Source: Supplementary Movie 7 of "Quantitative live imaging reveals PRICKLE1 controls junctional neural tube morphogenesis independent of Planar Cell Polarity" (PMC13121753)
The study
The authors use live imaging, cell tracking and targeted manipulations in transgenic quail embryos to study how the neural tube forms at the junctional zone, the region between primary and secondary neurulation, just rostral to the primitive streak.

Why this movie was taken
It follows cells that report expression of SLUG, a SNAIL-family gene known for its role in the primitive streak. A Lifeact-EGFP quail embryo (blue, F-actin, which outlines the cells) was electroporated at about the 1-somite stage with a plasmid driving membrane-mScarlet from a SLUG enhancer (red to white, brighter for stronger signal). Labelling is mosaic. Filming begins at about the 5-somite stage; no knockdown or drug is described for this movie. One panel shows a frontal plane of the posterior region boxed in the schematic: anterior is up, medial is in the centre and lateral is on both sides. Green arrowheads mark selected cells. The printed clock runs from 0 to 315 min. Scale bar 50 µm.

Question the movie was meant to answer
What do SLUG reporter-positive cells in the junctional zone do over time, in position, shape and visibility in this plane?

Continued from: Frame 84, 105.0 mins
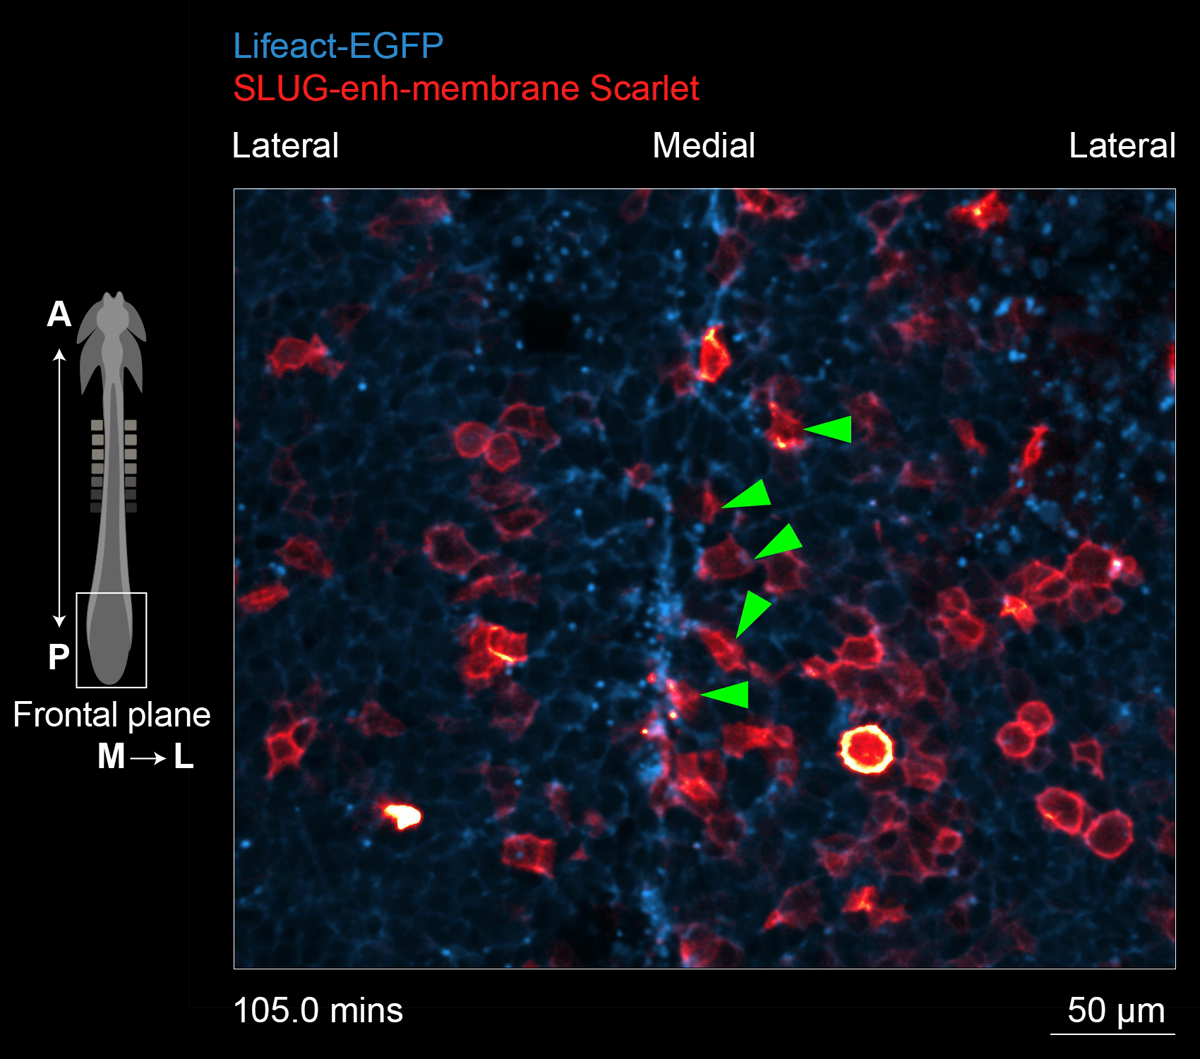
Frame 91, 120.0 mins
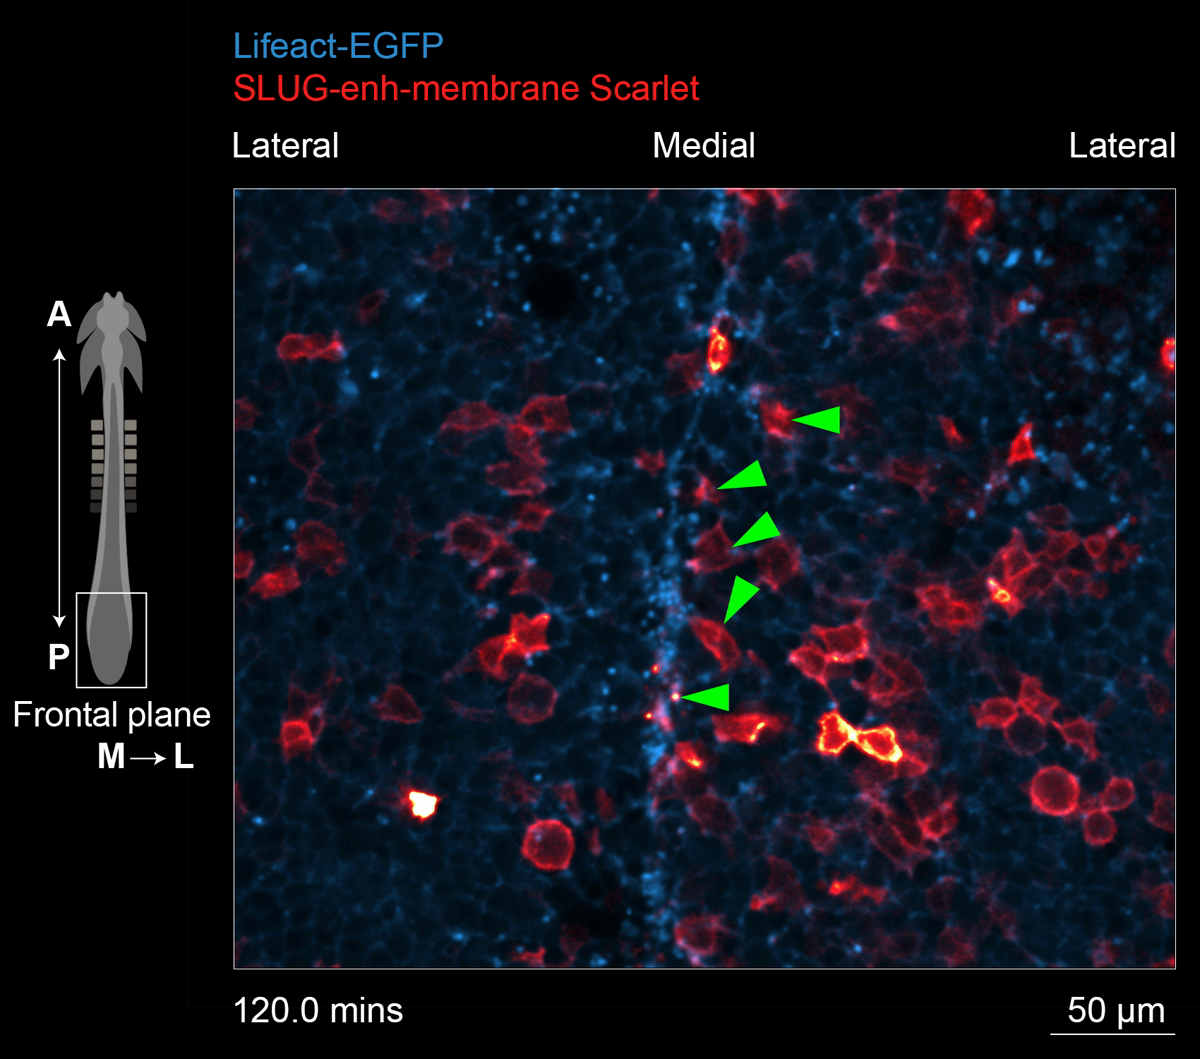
The most posterior marked cell has now gone almost entirely from this plane: its broad body beside the midline is lost, and the marker points only to a bright mScarlet point against the actin. After its earlier narrowing at the midline, this is the strongest sign so far of apical constriction with the body moving deeper, as in ingression. The point itself is weak evidence for a remaining apex, because it matches a spot that already lay beside the cell 15 min earlier and has moved with its neighbouring puncta; it may be shed membrane. This plane cannot show where the body went. A neighbouring unmarked midline cell also collapses to a small bright profile, while the other four marked cells remain visible.

Farther out, division continues. The very bright sphere is now two daughters joined by a narrow neck, so it is in cytokinesis, roughly mediolaterally. Of the two posterior spheres, the more lateral one has divided and the other is still round. Earlier daughter pairs become angular, apparently repacking into the sheet.

Opposite-flank cells approach by roughly 3-10 µm, and the second to fourth marked cells by about 3-8 µm.

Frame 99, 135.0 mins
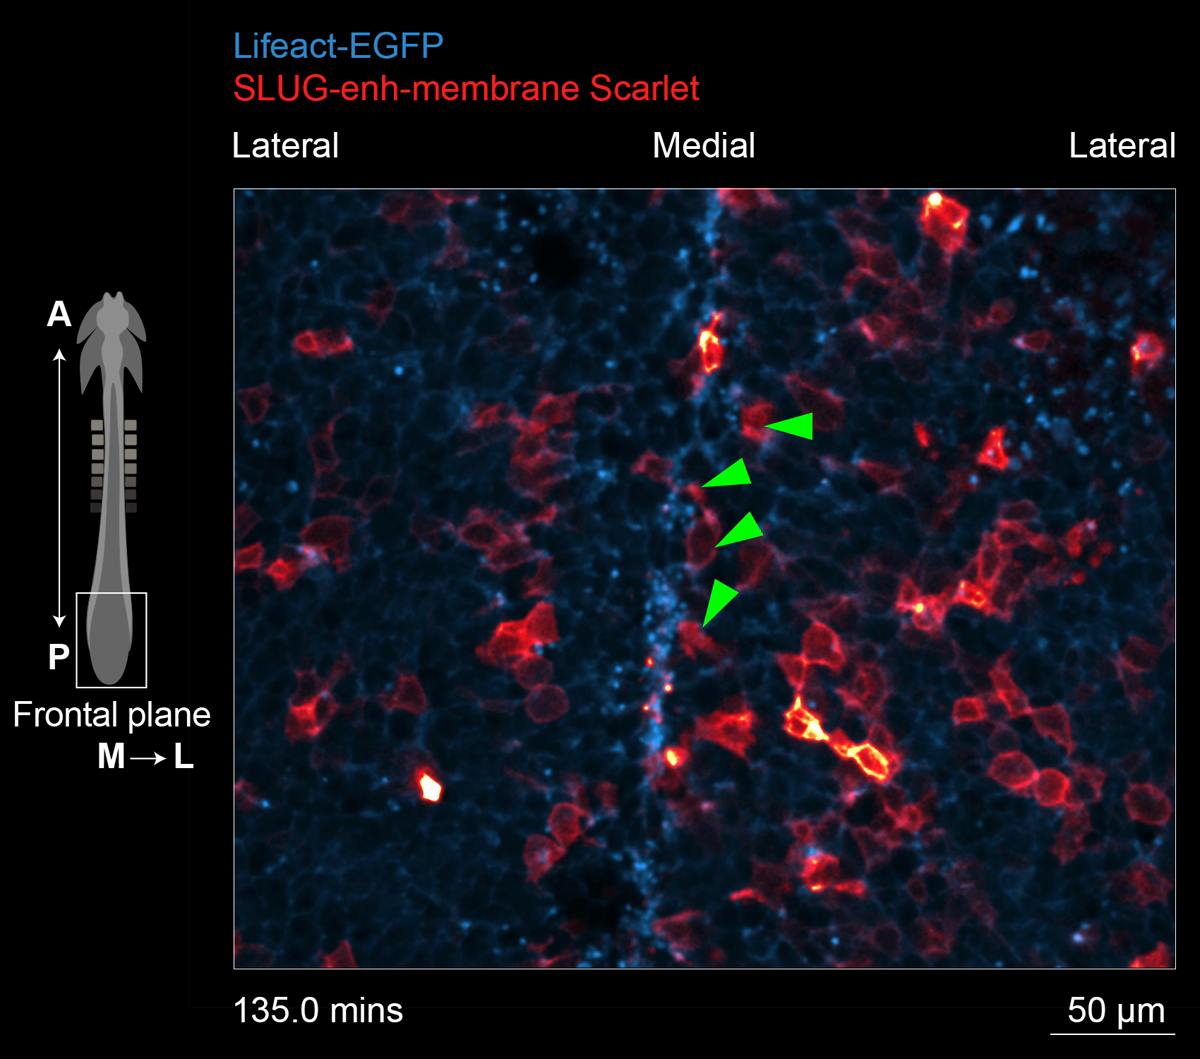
The most posterior marked cell has now gone from this plane: its arrowhead is removed and no body is visible. Its bright point probably remains in a trio of midline puncta that shifted together, so that membrane may be shed material or, less likely, an apical remnant. Loss after narrowing at the midline is what ingression would look like here, though the body's fate below is not visible.

Other cells seem to follow the same sequence. The fourth marked cell moves about 8 µm inward and condenses from elongated to compact, and an unmarked bright posterior cell halves its distance to the actin line and shrinks. The second is a small midline profile, but the third remains broad, so cells narrow individually.

Laterally, the remaining posterior sphere has divided, as has a round cell on the opposite flank. The very bright daughters move from about 20 to 30 µm apart, still linked by thin membrane, probably as the medial one is carried inward and neighbours rearrange between them. At the far lateral edge of a labelled cluster on the marked side, about 160 µm from the midline, several solid round bodies some 6 µm across lie apart from any outlined cell. They resemble fragments of dying cells, so labelled material can also be lost by a route other than ingression, although no death marker is present.

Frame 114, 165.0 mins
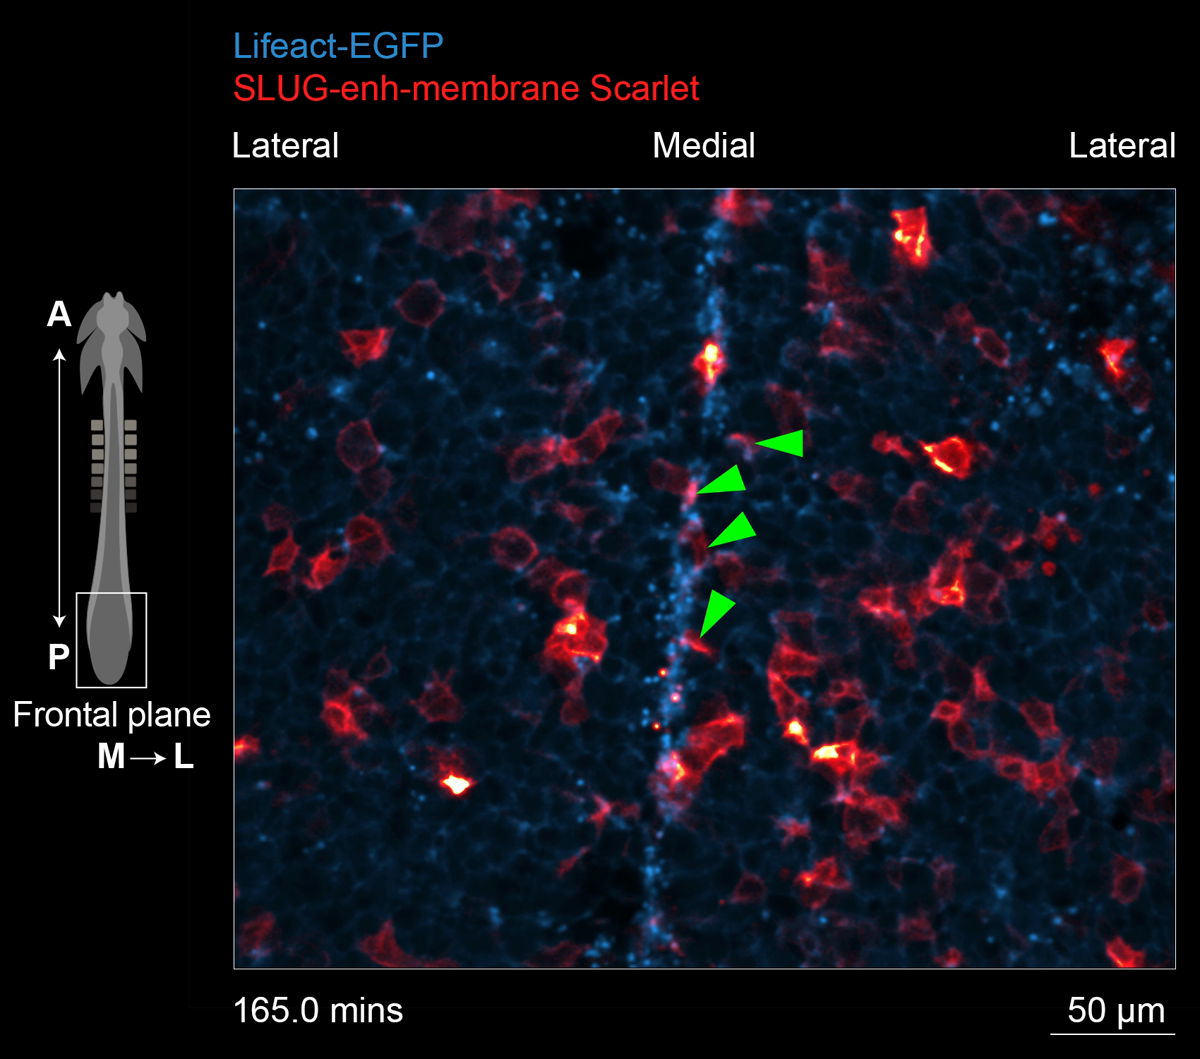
The midline is taking in a series of SLUG reporter-positive cells, each narrowing as it arrives. The actin there, patchy before, now forms a nearly continuous line that also extends farther anteriorly and posteriorly, without becoming clearly narrower. All four remaining marked cells persist, but each occupies less of this plane: the most anterior collapses from a broad body to a sliver within the first 15 min, still about 15-25 µm from the midline; the second lies on the actin line; the third, the last broad one, has narrowed against it; the fourth flattens into a wedge pointing at it. This fits apical constriction at or near the midline, but deeper sectioning cannot be excluded.

A posterior unmarked cell stretches to the midline, meeting the bright profile there. Opposite-flank cells approach by about 8-13 µm, and a former daughter pair thins to wisps. The very bright daughters close from 30 to about 16 µm, so their earlier separation was temporary, weakening the idea of lasting neighbour intercalation. The midline puncta persist without a body reappearing.

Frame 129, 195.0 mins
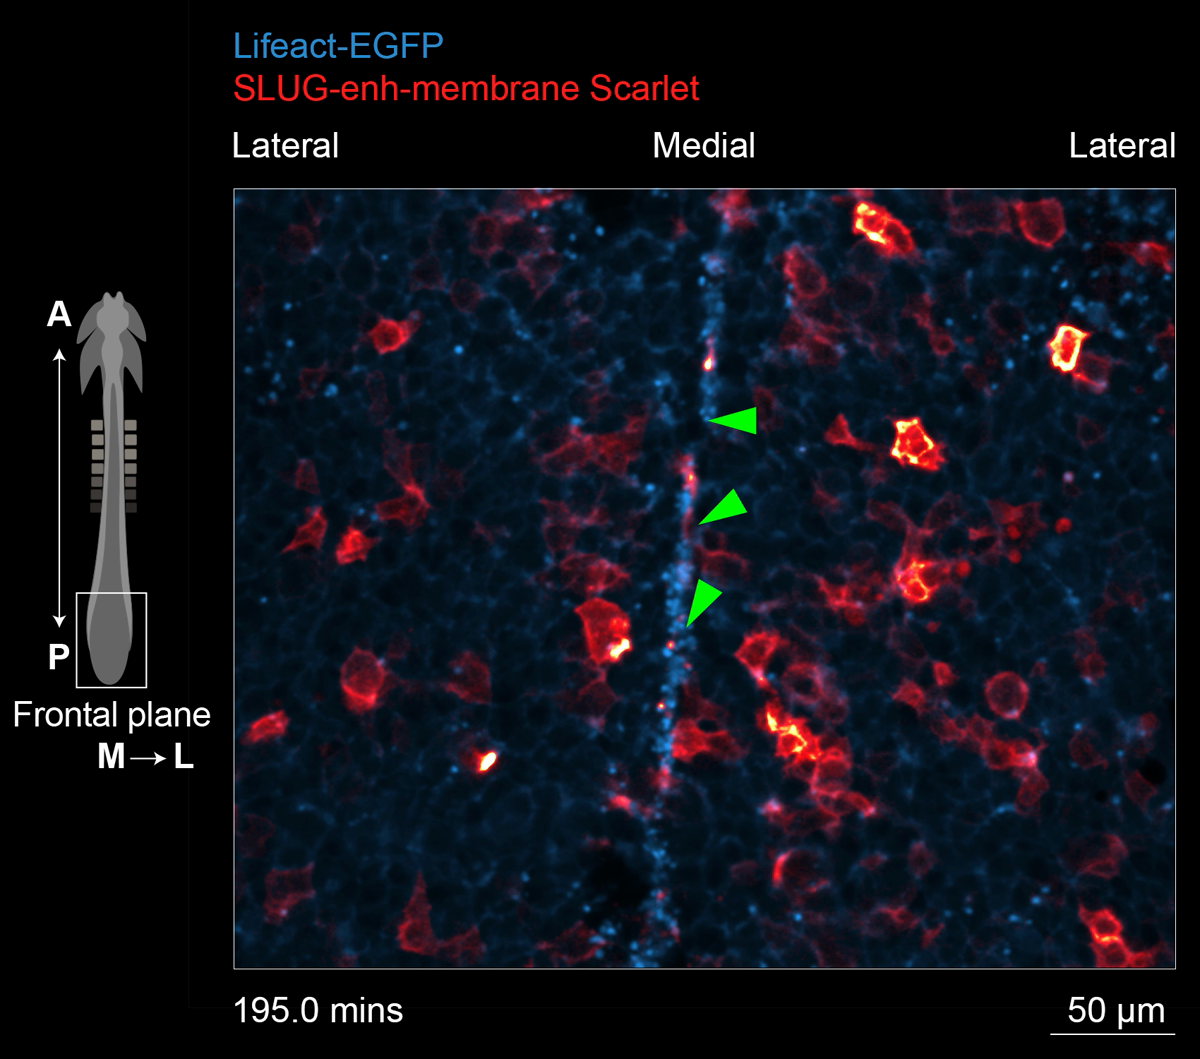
The SLUG reporter-positive cells are now leaving this plane one after another at the midline, which makes ingression there the most likely reading. The second marked cell shrinks to a bright membrane point on the actin line and then loses its arrowhead. The fourth flattens into the line without a distinct body, and the third thins to a streak. The most anterior, still a sliver off the midline at 180 min, is marked at the line by 195 min but barely visible, so its early narrowing preceded arrival. An unmarked anterior midline cell likewise collapses from a bright body to a point. Losses clustered at the midline make a simple focus shift less likely, since most lateral cells stay sharp, but the bodies' destination is unseen. Narrowing as such is not confined there: the brightest opposite-flank cell, about 70 µm out, also contracts to a small profile.

Convergence feeds this process from both flanks: bright lateral cells approach the line by about 11-18 µm in 30 min. The very bright daughters are now adjoining. A posterior lateral cell on the marked side rounds up, probably for mitosis, so cells still divide before arriving.

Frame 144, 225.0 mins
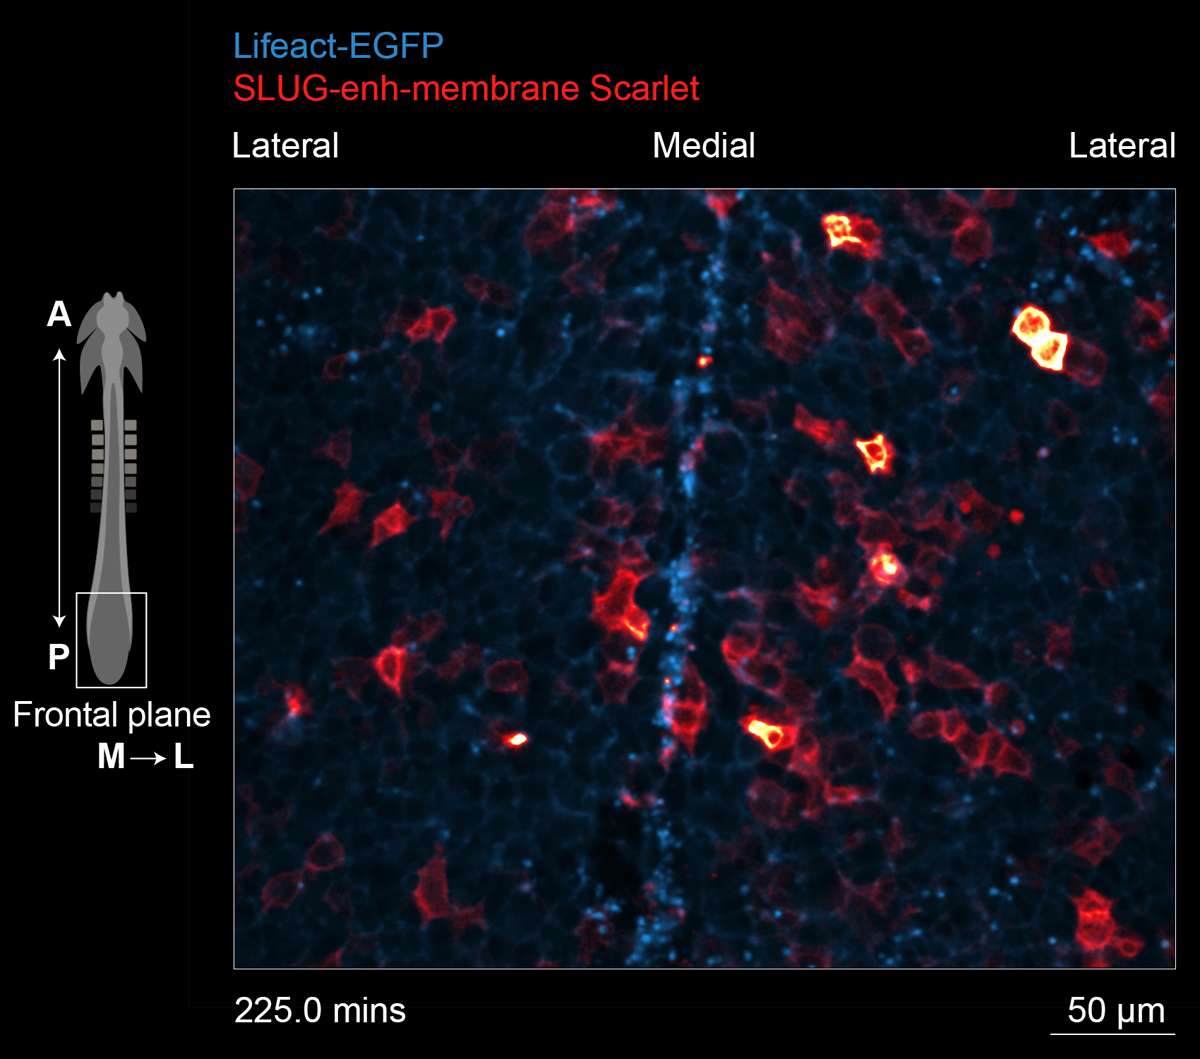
The last marked SLUG reporter-positive cells have gone from this plane: one arrowhead still points to the actin line at 210 min, without a distinct body beneath it, and none is left at 225 min, so all five were lost at or beside the midline. Ingression remains the best reading. A bright mScarlet point farther anterior persists on the actin line, perhaps a constricted apical remnant.

Convergence supplies the next cells, with labelled cells on both flanks closing on the line by about 10-19 µm in 30 min. A broad posterior profile becomes narrow and pressed lengthwise against the line; a bright membrane crossing it suggests two stacked cells. A large cell opposite approaches but stays broad. The brightest cell of that flank turns still more compact about 60-70 µm out, so loss of the body at the midline is a better signature of exit there than narrowing alone.

A very bright anterior lateral cell goes from angular to spherical to two touching daughters within 30 min, all the while moving inward by about 10 µm. Division therefore continues during the approach, and may help replenish the cells being lost.

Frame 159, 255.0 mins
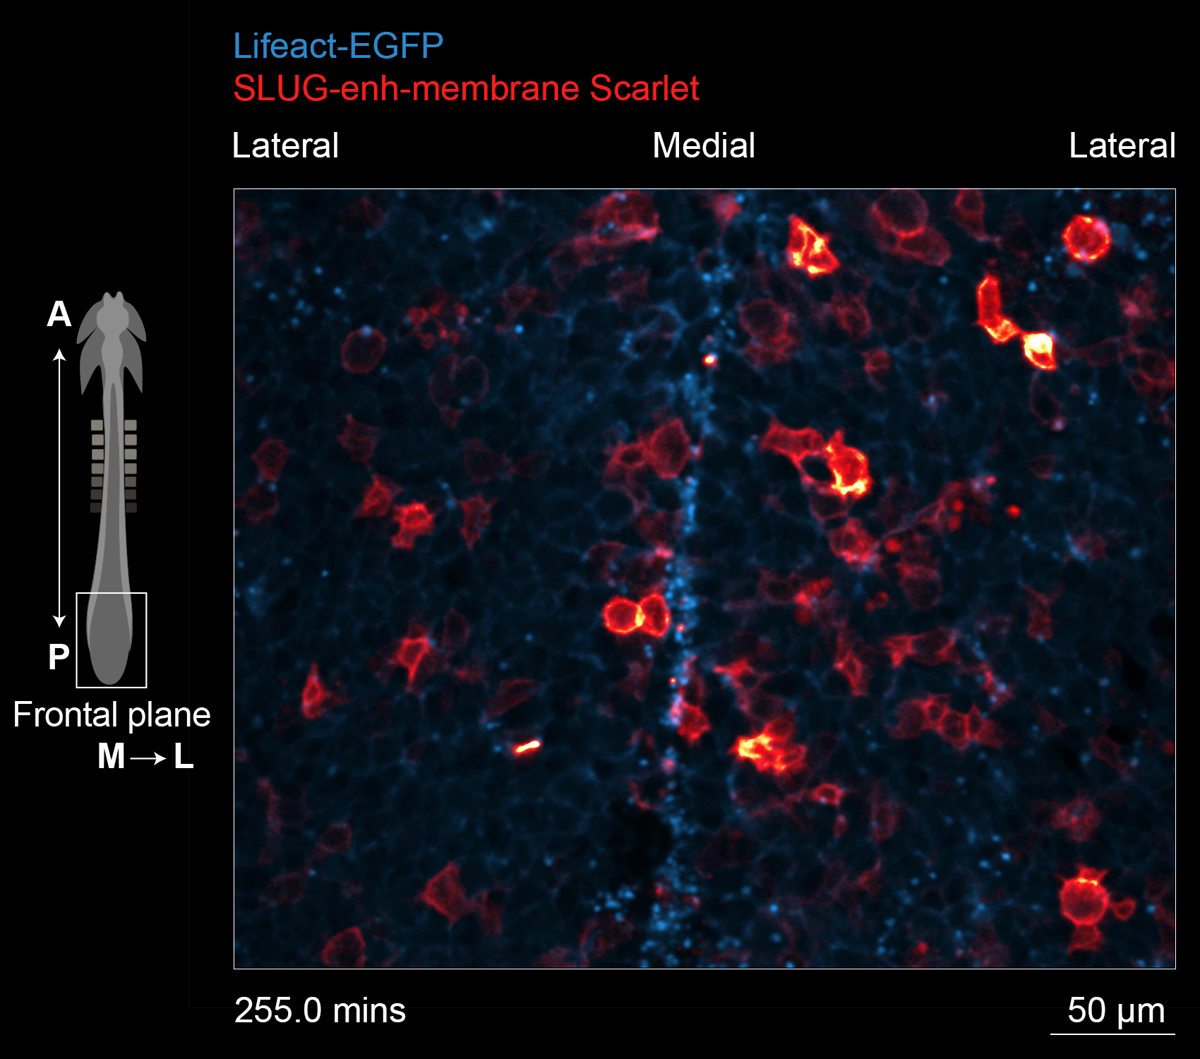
Some SLUG reporter-positive cells still divide at the edge of the ingression site, so arriving at the midline does not commit a cell to narrowing at once. The large cell beside the actin line, still broad at 225 min, rounds into a sphere by 240 min and is two touching daughters by 255 min. They lie mediolaterally, so the division places one daughter almost against the line.

Across the line, the lengthwise profile resolves into two stacked cells: the anterior one dims, and the posterior one stays bright and compact. Part of its apparent shortening is therefore one neighbour fading and not a single cell contracting, and both are still faintly or clearly in plane. The anterior mScarlet point persists on the actin.

Convergence continues from both flanks, by roughly 5-12 µm, somewhat less than in the previous half hour. The very bright anterior daughters separate as the more medial one elongates and moves inward about 15 µm, its sister only about 5 µm. Two lateral cells, one anterior and one posterior, round up, probably for mitosis.

